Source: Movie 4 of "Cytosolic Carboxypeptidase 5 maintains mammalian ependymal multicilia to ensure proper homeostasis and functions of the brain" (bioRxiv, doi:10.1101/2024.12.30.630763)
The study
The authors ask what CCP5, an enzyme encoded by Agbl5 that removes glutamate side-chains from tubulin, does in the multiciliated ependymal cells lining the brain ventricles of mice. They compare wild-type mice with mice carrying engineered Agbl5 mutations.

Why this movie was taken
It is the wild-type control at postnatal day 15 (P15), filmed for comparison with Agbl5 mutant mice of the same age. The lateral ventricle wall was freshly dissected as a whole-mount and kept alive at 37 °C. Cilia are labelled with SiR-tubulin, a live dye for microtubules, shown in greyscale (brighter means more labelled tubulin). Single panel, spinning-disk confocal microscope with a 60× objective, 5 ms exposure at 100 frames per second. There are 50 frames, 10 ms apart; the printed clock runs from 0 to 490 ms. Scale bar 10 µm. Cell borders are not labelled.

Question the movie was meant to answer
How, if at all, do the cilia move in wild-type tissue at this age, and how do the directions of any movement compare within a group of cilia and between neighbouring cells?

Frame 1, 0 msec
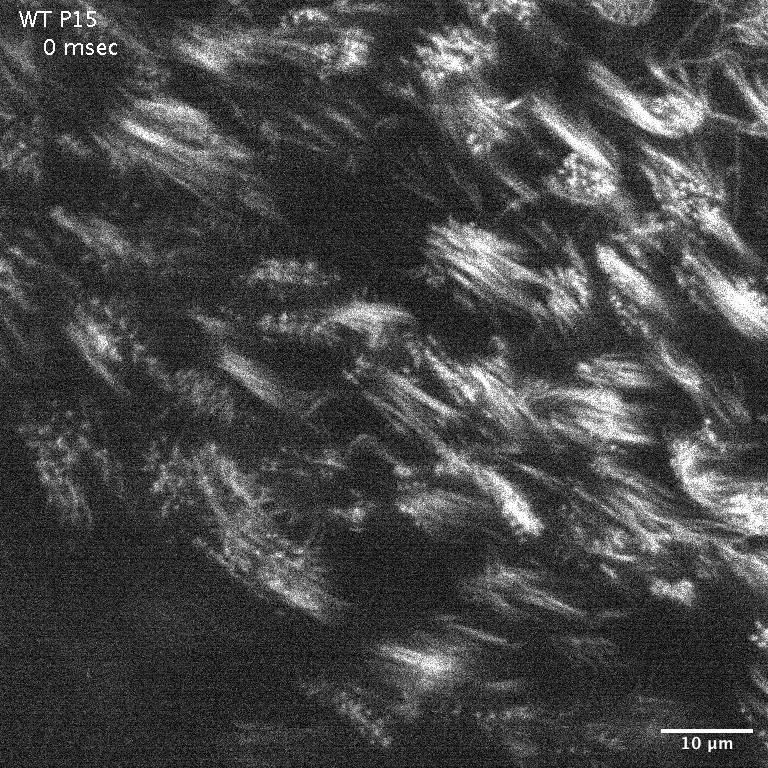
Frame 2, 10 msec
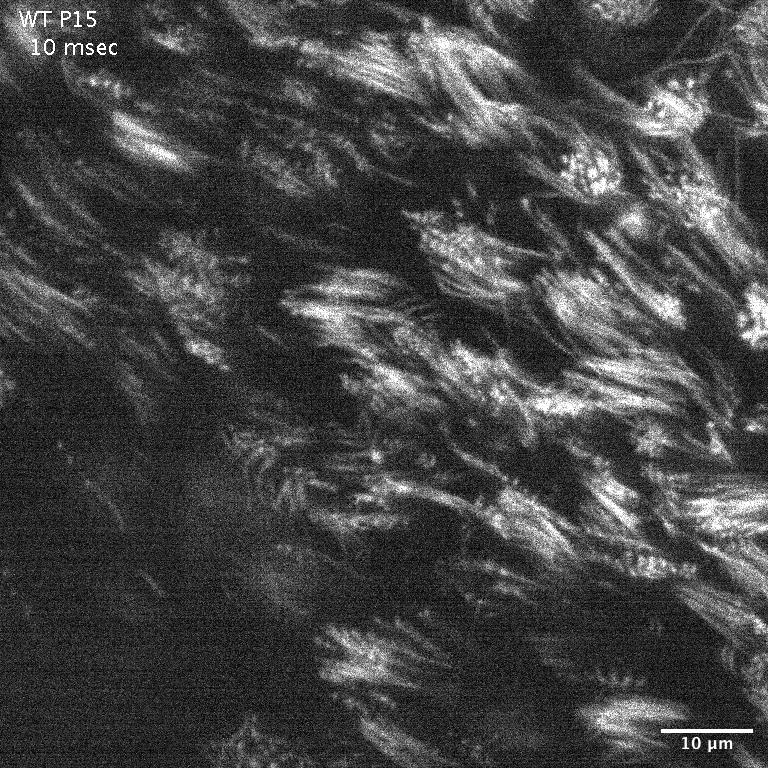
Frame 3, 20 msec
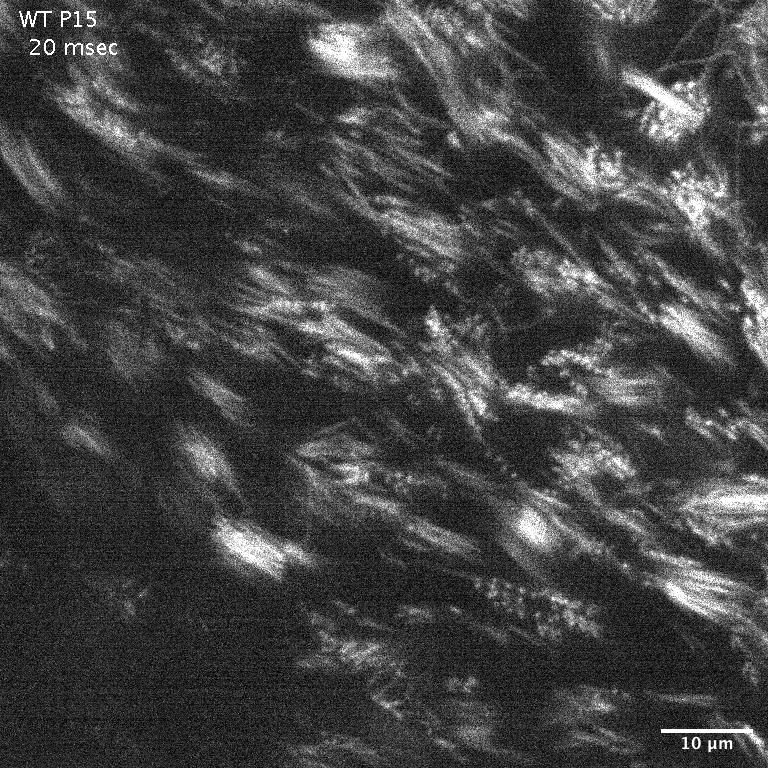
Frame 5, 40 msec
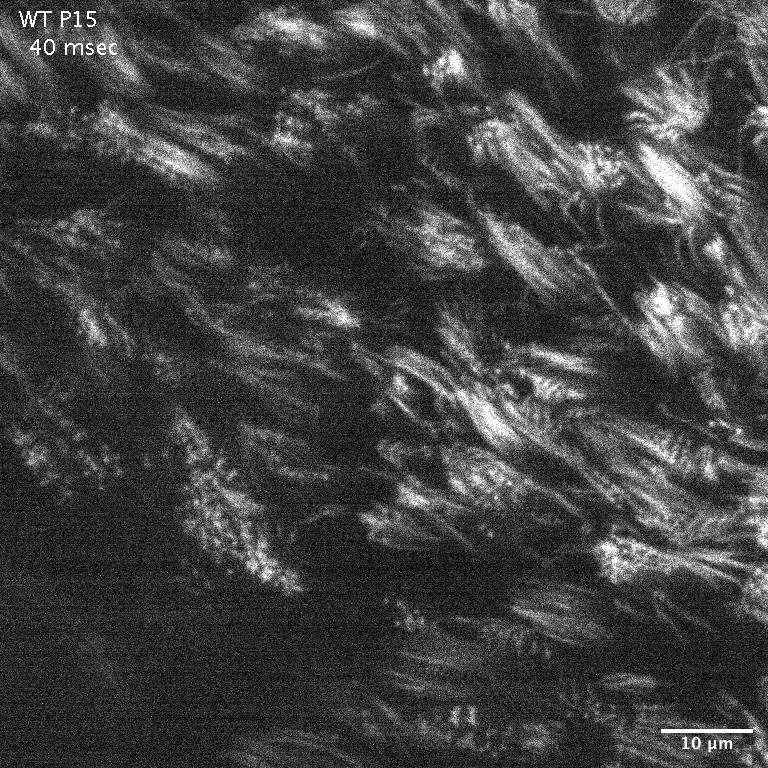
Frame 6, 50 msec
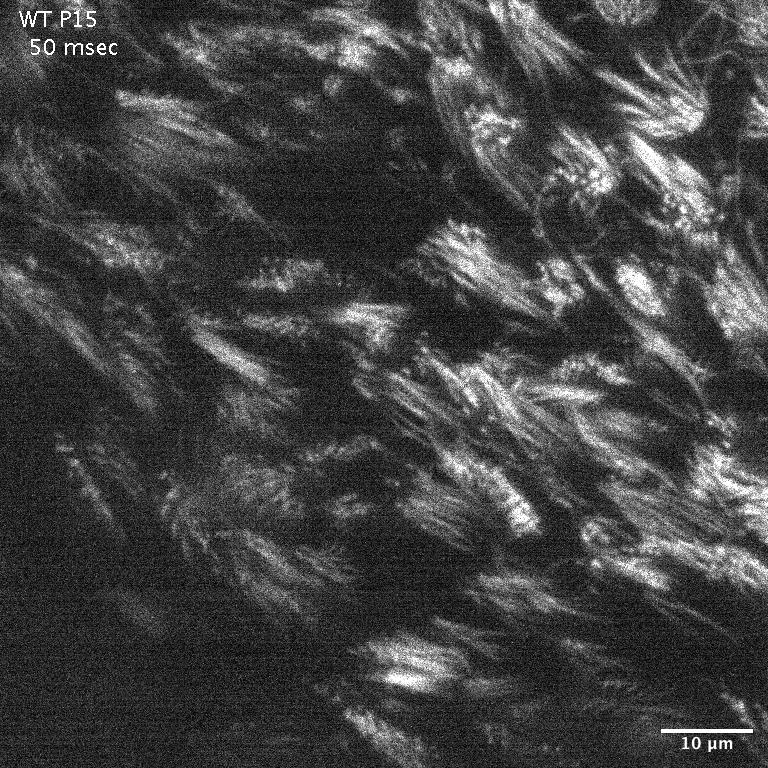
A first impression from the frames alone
Beat rate is ordered across the wall, perhaps in locked patches separated by steps. Seen: poses recur after about 45 ms beside the dim area, 47-50 ms near the lower edge and centre, 60 ms at the right margin and 65-70 ms in the upper right, in both halves of the record. Inference: the rate is spatially ordered rather than random. Tufts sharing one period over several beats suggest plateaus as well as a gradient, as expected of coupled oscillators with a gradient in natural frequency. Possible causes are maturation, load, temperature, dye dose or tubulin glutamylation; this movie cannot choose between them.

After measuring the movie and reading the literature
Cilia beat faster steadily across one field
In one 84-micrometre patch of a young mouse's brain-ventricle lining, all 13 cilia tufts counted followed a steady rise in beat rate from about 14 to 23 beats a second, but the tissue is tilted in almost the same direction, so the way it was mounted may be the cause.

Ependymal cells carry tufts of cilia that push cerebrospinal fluid. The first reader proposed that beat rate in this P15 wild-type field is ordered in space, perhaps in locked patches. The order is confirmed; the patches are disfavoured on one side and undecided on the other; the cause is untested.

All 13 tufts counted lie within 1 Hz of one curve rising from 14.2 to 23.4 Hz, and the farther tuft is faster in 51 of 51 pairs at least 15 um apart, and 15 of 17 closer pairs. A plane explains 88% of the variation between windows, against 6% for shuffled maps, and both halves of the record agree to 0.2 Hz. The extreme corner reads about 11 Hz, but the full twofold range rests on that corner. Tufts visibly regain their pose after about 71 ms in the upper right, 50 ms in the centre and 43-49 ms at left, though left patches are noisy and one right-side patch is inconsistent. The weak 25 Hz instrument flicker does not bias the estimate.

On the slow half only 2.7% of pairs one to two tufts apart share a rate, fewer than simulated plateaus of 20 um or more would give. On the fast half 20.5% do, more than a plain cell-by-cell slope with half a hertz of scatter predicts; more variable cells or shared-rate groups of 20-25 um both fit. This goes against my first, whole-field reading. Phase locking needs a longer record.

The gradient is not seen in the two other well-beating movies, P45 wild type and P15 mutant (0 of 2). No second P15 wild-type field exists.

The tissue tilts within 8-14 degrees of the rate gradient: cilium roots are in focus at the slow corner, shafts and tips at lower left. If the slow corner lies nearer glass, load could slow it. Against this, static texture does not predict rate in the other movies, and the brightness correlation reverses once position is removed. A maturation gradient or fold would look similar. Load remains an inference.

The paper pools P15 rates without position. Fig. 7D spans about 13-24, close to the range within this field. Its slow and fast halves average 17.2 and 20.9 Hz, against 21.3 in the mutant movie, so tuft choice could influence the reported small difference; this cautions but does not refute.

Nearest known work maps varying beat rates on the same wall (PMC11870595); zebrafish epithelia show frequency patches (PMC9940908). What is left is one ordered, one-axis rise in one field. Next: several P15 fields, longer records, measured surface height and a changed coverslip gap.

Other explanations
1. Biological gradient (maturation, cilium number/length, calcium or nNOS tone, glutamylation), about 35%. For: the paper's P15 wild-type rates are slower than P45. Against: steep for 84 um, no marker, no second field.
2. Frequency-locked multi-cell patches as well as the gradient: about 20% in the fast half, about 5% in the slow half. For: 20.5% flat pairs in the fast half and apparent steps. Against: 2.7% flat pairs in the slow half, tuft-length residuals; uneven individual cells fit equally well.
3. Focus/brightness biasing the rate estimate, under 3%: the rhythm is seen by recurrence. The tilt itself is real and aligned, so focus remains a marker of a possible cause.
4. Flicker or sampling, under 1%.
5. Temperature, under 2%: 10 C over 90 um needs about 70 kW per square metre.
6. Uneven dye, about 5%: slow tufts are brighter (rho about -0.46 raw), but brightness and focus cannot be separated.

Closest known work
Nearest: PMC11870595 (opened by keyword): mouse lateral-ventricle wall with per-pixel beat-rate maps; reports coordinated motion "albeit with varying CBF across the field" and no rate difference between straight and convoluted flow regions. Same tissue and approach. Left as new: a measured one-axis ordering with absolute rates in a P15 field. Its heat-map panels could not be viewed, so a gradient there is not ruled out.
PMC9940908 (opened by keyword): zebrafish nose and adult brain; stable frequency patches, coherence lost by about 20-30 um. Spatial order is the same idea; differs in species and in patches rather than a one-way rise.
PMC5651853 (opened by keyword): three ependymal cilia types by rate and region at whole-ventricle scale.
Not opened, abstracts only: PMC8008965 (nNOS and tracheal rate), PMC6197291 (single cilia under load). PMC7165462 was unavailable.

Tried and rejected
Rejected: flicker, duplicated frames, estimator bias, temperature. Withdrawn after checking: the claim that plateaus of 25 um or more are disfavoured over the whole field; it holds only for the slow half. 33-35 Hz outliers in dim windows were treated as noise or harmonics and left out of the fits. Movie 2's uniform 25 Hz map is flicker. The gradient axis (152 deg) is about 60 degrees from the mean shaft axis (32 deg), so no upstream/downstream reading was made.

